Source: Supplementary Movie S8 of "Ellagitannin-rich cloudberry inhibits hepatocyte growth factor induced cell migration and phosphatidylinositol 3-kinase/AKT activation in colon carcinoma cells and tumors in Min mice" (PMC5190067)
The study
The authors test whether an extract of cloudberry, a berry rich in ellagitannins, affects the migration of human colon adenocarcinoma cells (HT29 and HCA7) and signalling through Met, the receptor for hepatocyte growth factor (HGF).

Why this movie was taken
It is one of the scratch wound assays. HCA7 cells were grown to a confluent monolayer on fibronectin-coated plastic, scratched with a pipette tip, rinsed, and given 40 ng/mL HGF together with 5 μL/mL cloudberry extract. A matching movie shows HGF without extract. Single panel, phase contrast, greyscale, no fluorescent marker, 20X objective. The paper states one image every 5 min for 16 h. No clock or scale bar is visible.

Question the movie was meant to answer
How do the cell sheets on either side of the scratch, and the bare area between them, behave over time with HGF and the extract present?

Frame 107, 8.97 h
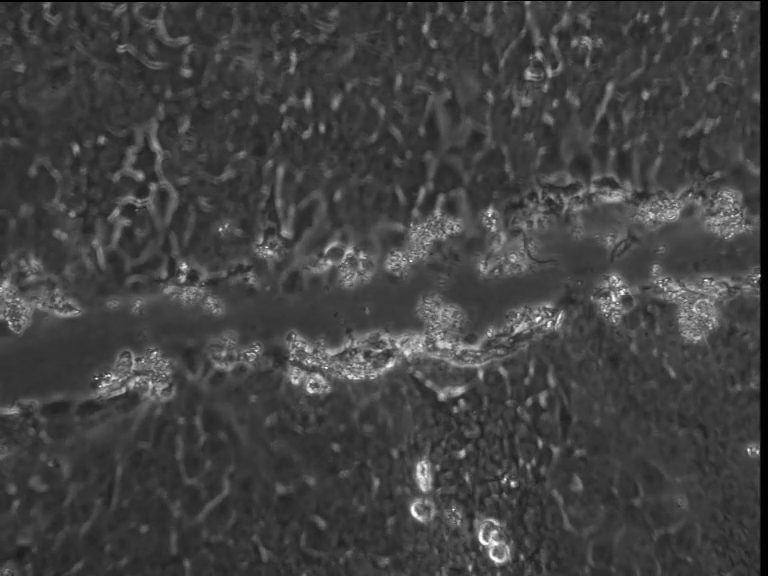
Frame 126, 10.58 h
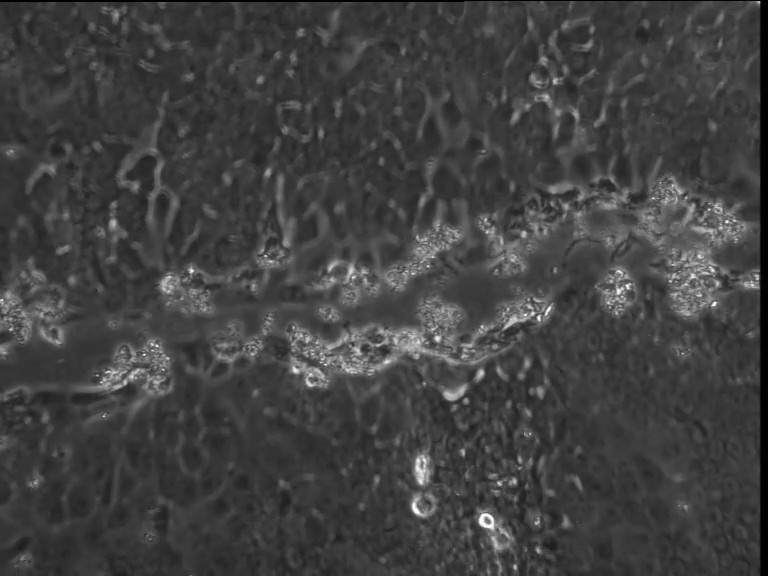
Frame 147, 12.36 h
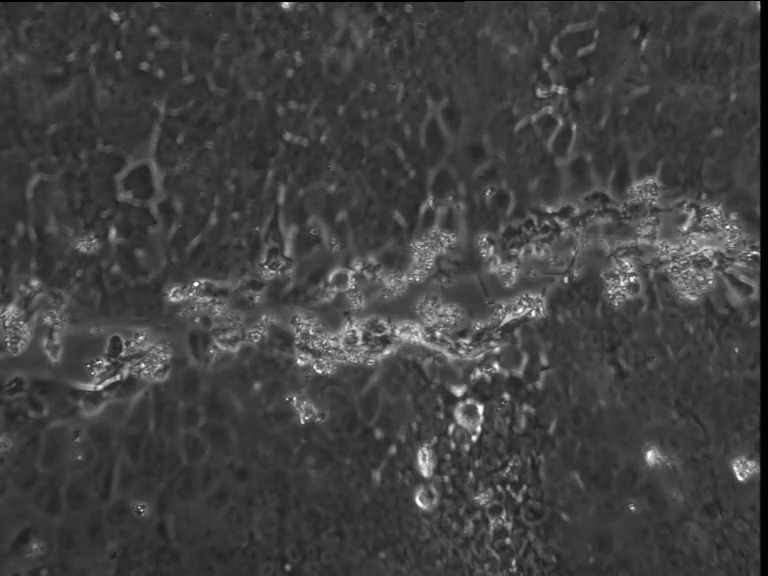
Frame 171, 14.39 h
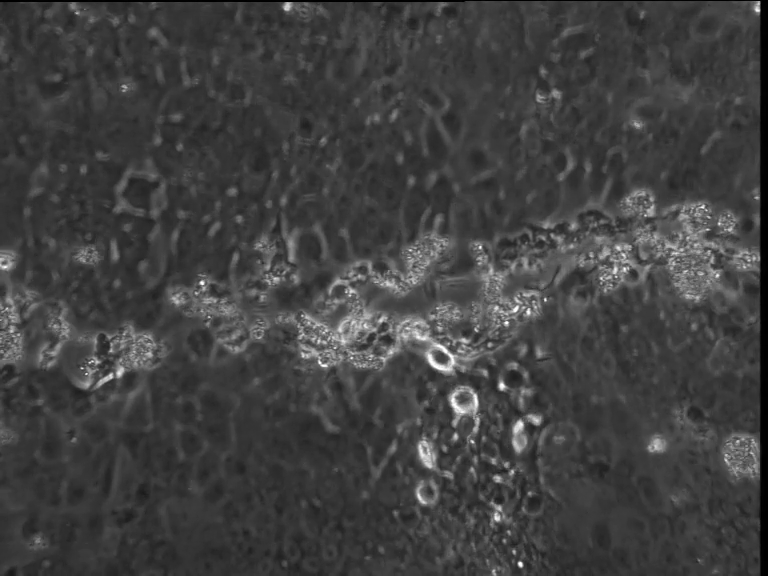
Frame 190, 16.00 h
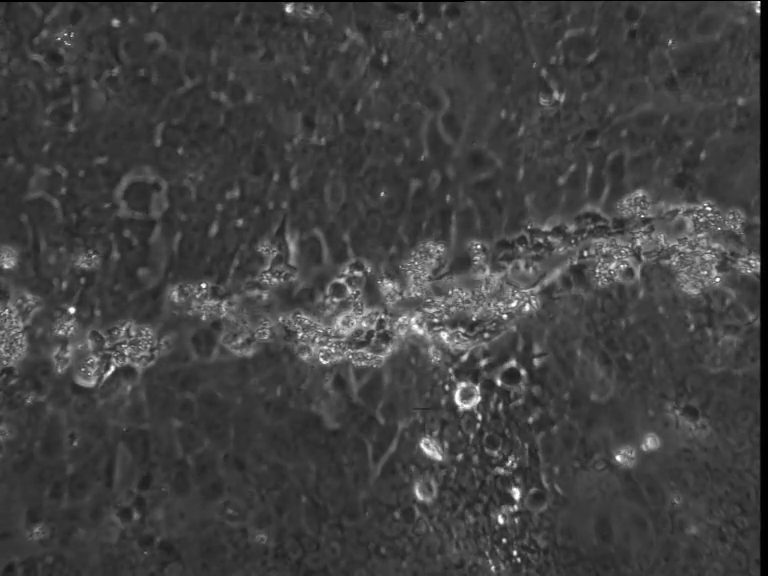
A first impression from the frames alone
Damaged patch stays crowded and seems squeezed by flattening neighbours just as its cells swell and rupture, possibly mechanical cell competition. Seen: cells on both sides become broad and smooth while this patch stays small-celled and rough to the end. From about 8 h it looks like a narrowing wedge, and most new phase-bright bodies arise inside it from about 10.9 h, several ringing and then fragmenting. The scrape was over ten hours earlier, so direct injury does not easily explain the late start. Known: in other epithelia, crowded or damaged cells compressed by fitter neighbours can be extruded or killed. Inference: migrating neighbours compress this patch late in closure and eliminate its cells. Delayed death from scraping, extract toxicity or poor attachment could give the same picture, and the HGF-only sheets also show swelling bodies.

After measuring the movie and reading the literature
Lagging crowded patch shrinks slightly before cells swell
In one movie, a crowded patch behind a damaged wound edge lags the sheet beside it and shrinks by about 5% just before swollen bright bodies appear in it, but similar bodies were there from the start, so squeezing as their cause is untested.

First, what could not be tested: with no death marker, nuclear label, contractility block or barrier-made wound, this single patch cannot show why its cells swell.

Behind the crushed stretch of the lower margin lies a patch of small, rough cells. It stays rough for 16 hours while the sheet around it becomes smooth. By frame 182 it has advanced about 23 px, against 47-54 px to the left and 35-38 px just to its right, although the far right edge is as slow. Over frames 26-182 it gains 2.8% in area; all 14 comparison boxes gain 8.5-28.6%.

Was it squeezed? Mildly, yes. I followed local texture with a tracker that recovered a synthetic squeeze. From frame 98 to 126 the patch loses 5.3% of its area. None of 14 outside boxes loses as much, though they overlap and amount to about three independent regions. Four tracker settings agree. The loss is greatest in frames 94-122, just before the first late body at frame 128. This goes against my first reading, which called it ordinary. But the narrowing is small (1.4% by frame 126), and the strong wedge seen by eye comes largely from flanks losing texture, with softening focus.

Does squeezing explain the bodies? Three of the five large late bodies in the lower sheet are in the patch, or two of four if one touching an older body is dropped; with the patch near a fifth of the sheet this is only suggestive. Against it, two ring bodies are already there at frame 1 and companions appear in frames 5-24, while the patch was expanding. Later, outside boxes lose more area with few bodies, though that tracking is less secure. The frame-128 body persists five hours; others break up. Dying cells and fluid vacuoles cannot be told apart.

In HCA7 cells with HGF alone, rough clusters also carry bright bodies from the start and rimmed bodies enlarge late; one such cluster is not compacted, and another shortens along with its whole seam. The extract is thus not needed for the bodies, and the authors report no necrosis at this dose.

The simplest account is still a weakened, lagging patch whose cells fail in two waves, with slight compaction as a by-product. Latent death after scratching is published (PMC3167843). Established mechanical competition involves several-fold compaction of known losers (PMC4848481), not 5%. What remains new is one case in which slight compaction precedes a second wave. The source paper's Figures 3 and 4, its supplement and the passages read do not report it.

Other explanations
1. Mechanical competition (about 15%). For: area loss of about 5% precedes the f128 body and is specific to the patch, 0 of 14 outside boxes, in all tracker settings. Against: first-wave bodies arose without it; outside boxes later lose up to 14.5% in 28 frames (f154-182) with only two late bodies outside, although late tracking near the gap may be unreliable; n = 1 patch. S6 is mixed: the box over the upper cluster, where a ring enlarges, changes by -0.1% width and +3.2% height f98-126 (not compacted), while the lower cluster box changes -2.7% and -9.8% as its ring enlarges, but every box along that seam shortens too.
2. Fluid vacuoles, blisters or small lumens rather than death (about 12%). For: the f128 object appears within one frame and persists 5 h; dark rimmed discs nearby. Against: others break up.
3. Extract toxicity (about 5%). Against: bodies without extract in S6; authors saw no necrosis by trypan blue, data not shown. For: more debris here, one field.
4. Optical effect (about 3%): softening focus plus flattening flanks exaggerate the wedge. It does not explain the bodies, and outside boxes do not show the area loss.

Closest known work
Nearest to the bodies: PMC3167843 (opened by passage), epithelial wound assay. Same: latent death hours after scratching by live/dead stain (Fig. S2 legend). Differs: no lagging or compacting patch.
Nearest to the claim: PMC4848481 (opened by passage), mechanical cell competition in MDCK. Same: compaction precedes loss of surrounded cells. Differs: known scribble-silenced losers, about 4.5-fold density against pure cultures, p53/ROCK tests; here about 5% area loss and no markers.
PMC7723264 (abstract only): keratinocytes bypass immobile obstacles in scratch wounds.
PMC10690596 (abstract only): fluid-filled epithelial domes, a lead for persistent bodies.
Left as new: one unmarked patch in a closing carcinoma sheet that lags and compacts slightly before a second wave of bodies.

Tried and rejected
- My first version said the patch's late area loss was within the range of other boxes. It relied on an end-point comparison with a box at x 70-180 at f182. Comparing at the time that matters (f98-f126) reverses this: 0 of 14 boxes lose as much, robust to window and step. Withdrawn.
- 'On and off from the start' also withdrawn: the counts fit two waves with a quiet interval.
- Texture-threshold outline: unstable as flank texture falls.
- Texture-peak count in the patch: 4.6-5.4 per 1000 px2 early, 4.3-4.6 late, no rise; not a nuclear count, so too coarse to test 5%, but it does not support crowding.
- Automatic body tracker also picks up borders and debris; only large bodies checked by eye are used; HGF-only list was cut by the output limit.
- First displacement script failed; replacement recovered a synthetic squeeze (true 0.904, found 0.902).
- S6 strain near the seam mixes gap, debris and meeting fronts.

